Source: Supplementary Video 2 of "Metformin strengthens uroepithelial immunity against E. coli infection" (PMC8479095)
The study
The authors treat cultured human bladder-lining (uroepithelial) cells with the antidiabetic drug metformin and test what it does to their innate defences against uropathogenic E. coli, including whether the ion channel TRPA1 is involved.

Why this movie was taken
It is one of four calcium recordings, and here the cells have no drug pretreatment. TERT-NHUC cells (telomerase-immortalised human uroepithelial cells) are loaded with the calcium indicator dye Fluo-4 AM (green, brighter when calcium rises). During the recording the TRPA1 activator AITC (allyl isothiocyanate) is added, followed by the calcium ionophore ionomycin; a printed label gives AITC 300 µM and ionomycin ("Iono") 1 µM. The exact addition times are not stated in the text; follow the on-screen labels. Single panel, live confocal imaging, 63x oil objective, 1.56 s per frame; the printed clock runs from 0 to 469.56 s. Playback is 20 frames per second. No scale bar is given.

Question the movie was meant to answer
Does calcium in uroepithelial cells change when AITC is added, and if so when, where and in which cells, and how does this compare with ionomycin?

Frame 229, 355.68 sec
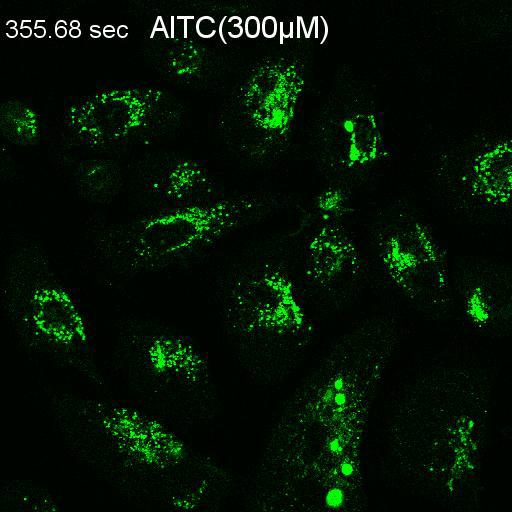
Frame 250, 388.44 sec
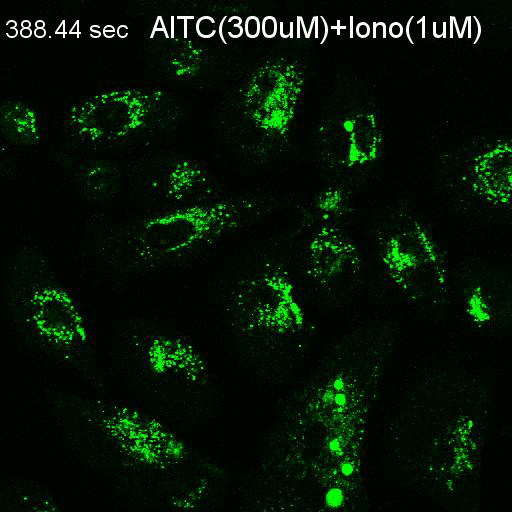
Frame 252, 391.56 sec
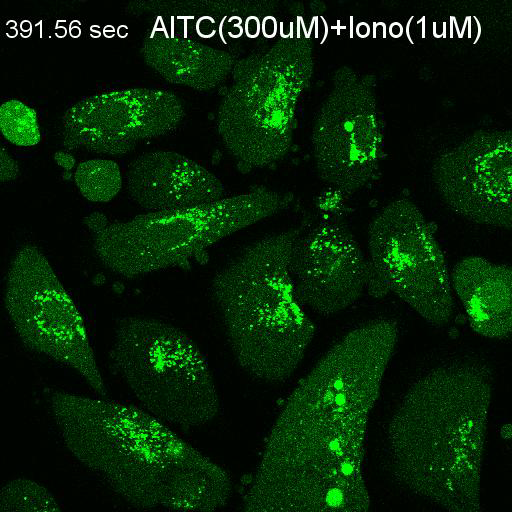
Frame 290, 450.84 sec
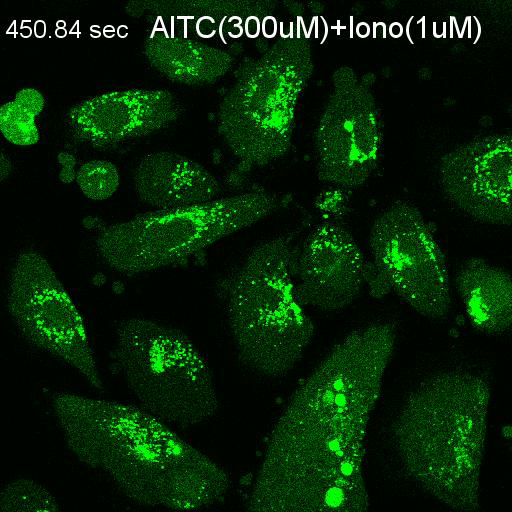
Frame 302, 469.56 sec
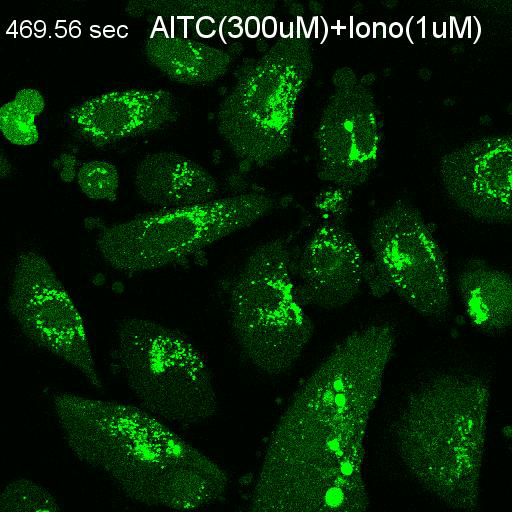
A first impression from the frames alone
Round blebs or vesicles form under the thiol-reactive drug, and some look separate from any cell. Seen: faint round protrusions from about 315 s under 300 µM AITC, then many clear round bodies once ionomycin is in, several with no visible connection to a cell in this plane. Known: thiol-reactive agents such as N-ethylmaleimide can drive cells to shed giant plasma membrane vesicles. Inference: AITC, also thiol-reactive, may release the membrane from its cortex in a similar way, within a minute or so. The notes say some blebs also form with TRPA1 inhibited, which favours chemistry over channel entry.

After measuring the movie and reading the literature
Mustard-oil compound makes bladder cells sprout round blebs
Within about half a minute of adding a high dose of the mustard-oil compound AITC, at least 11 of 18 bladder-lining cells in one movie began to grow round membrane blebs, before ionomycin made them bright, and some cells also did so with an inhibitor of the AITC-sensing channel TRPA1 present.

What cannot be tested comes first. There is no vehicle control, thiol scavenger, second electrophile or actin marker, and one field per condition, so mechanism is inference.

What is seen is firmer. Round bodies form at cell rims after the 300 µM AITC step, not with ionomycin alone. Before ionomycin the dye is dim, so single frames hide them. Averaged frames show smooth rims through baseline and 10 µM AITC, then faint round bodies where bright ones later stand. Local contrast at 35 sites was nil to 290 s, 0.23 at 292-307 s and 1.52 at 351-388 s, when 83% exceeded matched random sites against 3% at 10 µM. A second, more cautious version gave 25 of 39 against 1 of 39, beside 11 of 18 cells. The remaining 14 sites are not detectable before ionomycin, and some lobes grow after it, but the count is already full in the first bright frame. The changepoint is 285 s, about 15 s after the label.

With the TRPA1 inhibitor A96, 13 of 33 sites, beside 6 of 11 cells, are lit before ionomycin, against 2 of 33 at 10 µM. The metformin movie is marginal, 6 of 15 against 2 of 15. Metformin plus ionomycin without AITC gives too few bodies to test by contrast, and by eye only ruffled rims. Blind detection of blobs did not discriminate.

Chemistry is thus plausible but not cleanly preferred over calcium. Cytosolic signal is small when blebs form. Yet A96 beads are smaller and later, and Fluo-4 still rose under A96 from 14.2 to 18.7 units, so block may be incomplete. I put mainly TRPA1-independent chemistry at one half.

Shedding is weaker still. Fourteen of 37 bodies look separate in this plane, but 14 of 17 tracked bodies moved no more than 1.7 px in 78 s. Out-of-plane attachment, tethers or adhesion to the dish are likelier than free vesicles.

The paper's text, Fig 2 and supplement text do not mention blebs; the Fig S2 image could not be opened. Thiol-reactive compounds are long known to bleb cultured cells (PMC5986851), and AITC lowers F-actin over hours in leukaemia cells (PMC3734051). What is left as new is AITC, this cell type and the speed. It is a new case of a known kind, and a caution that 300 µM AITC may not be a clean channel stimulus.

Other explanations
1. TRPA1 or other calcium entry drives or enlarges blebs. For: organelle-like and slight cytosolic Fluo-4 rise in the same seconds; residual response under A96; smaller, later or fewer blebs with A96 or metformin; TRPA1 is a listed route to blebbing. Against: blebs beside 6 of 11 A96 cells; much larger ionomycin calcium load with metformin gives no round blebs in about 95 s. About 0.25 as main cause.
2. Ionomycin makes the blebs. Against: 64-83% of sites detectable earlier; full count in first bright frame. For: 14 of 39 sites not detectable before it, and some lobes grow later. About 0.05 for the set; likely for a minority.
3. Bolus, solvent or osmotic effect of the 300 µM addition. No vehicle control; 10 µM and metformin additions gave none. About 0.10.
4. Pre-existing bodies revealed by brightening or focus drift. Against: no local contrast for 290 s while cytosol is visible. Slow focus or shape drift is real. About 0.05.
5. Light or dye toxicity. Against: movie 1 clean for the same imaging time. About 0.05.
6. Retraction remnants: possible for upper-right bodies, where a spread cell lay at the start; included among the above.

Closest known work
Nearest, opened: PMC5986851, a review: thiol-reactive compounds (NEM, iodoacetamide, acrolein, formaldehyde) bleb essentially all cell types tested within 30-60 min and release 100 nm to 10 µm vesicles; actin thiols and TRPA1 are proposed targets. Same: chemistry class and round blebs. Left as new: AITC, urothelial cells, onset in tens of seconds, and presence with A96; isothiocyanate does not appear in the passages read.
Opened: PMC3734051: AITC 20 µM lowers F-actin in leukaemia cells over hours with apoptosis. Same drug; differs in cell, dose and time; no bleb finding in passages read.
Not opened (abstract only): PMC4691101, AITC slows actin-dependent transport in Arabidopsis; PMC7881560, TRPA1-independent AITC signalling in fibroblasts; PMC6750080, side-effects of chemical vesiculants.
Searches for AITC or isothiocyanate with blebs or vesicles gave no direct report; open-access titles and abstracts only.

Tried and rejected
Blind blob detection before ionomycin failed: rim speckle gave 133-137 hits before and 208 after in movie 2, but no separation in the others (movie 4: 114 then 133; movie 3: 226 then 197; movie 1: 144 then 156), so it neither supports nor refutes. First traces against a shared control drifted upward before AITC because of changing edge haze, and its 3-SD test had a 13-20% null rate; replaced by local-ring contrast. Movie 1's late window in a check overlapped ionomycin and is not used. Free-floating vesicles rejected for most bodies (14 of 17 within 1.7 px; a free 2 µm sphere should wander several µm, established physics, pixel size assumed). Sites bright before 300 µM AITC were excluded.

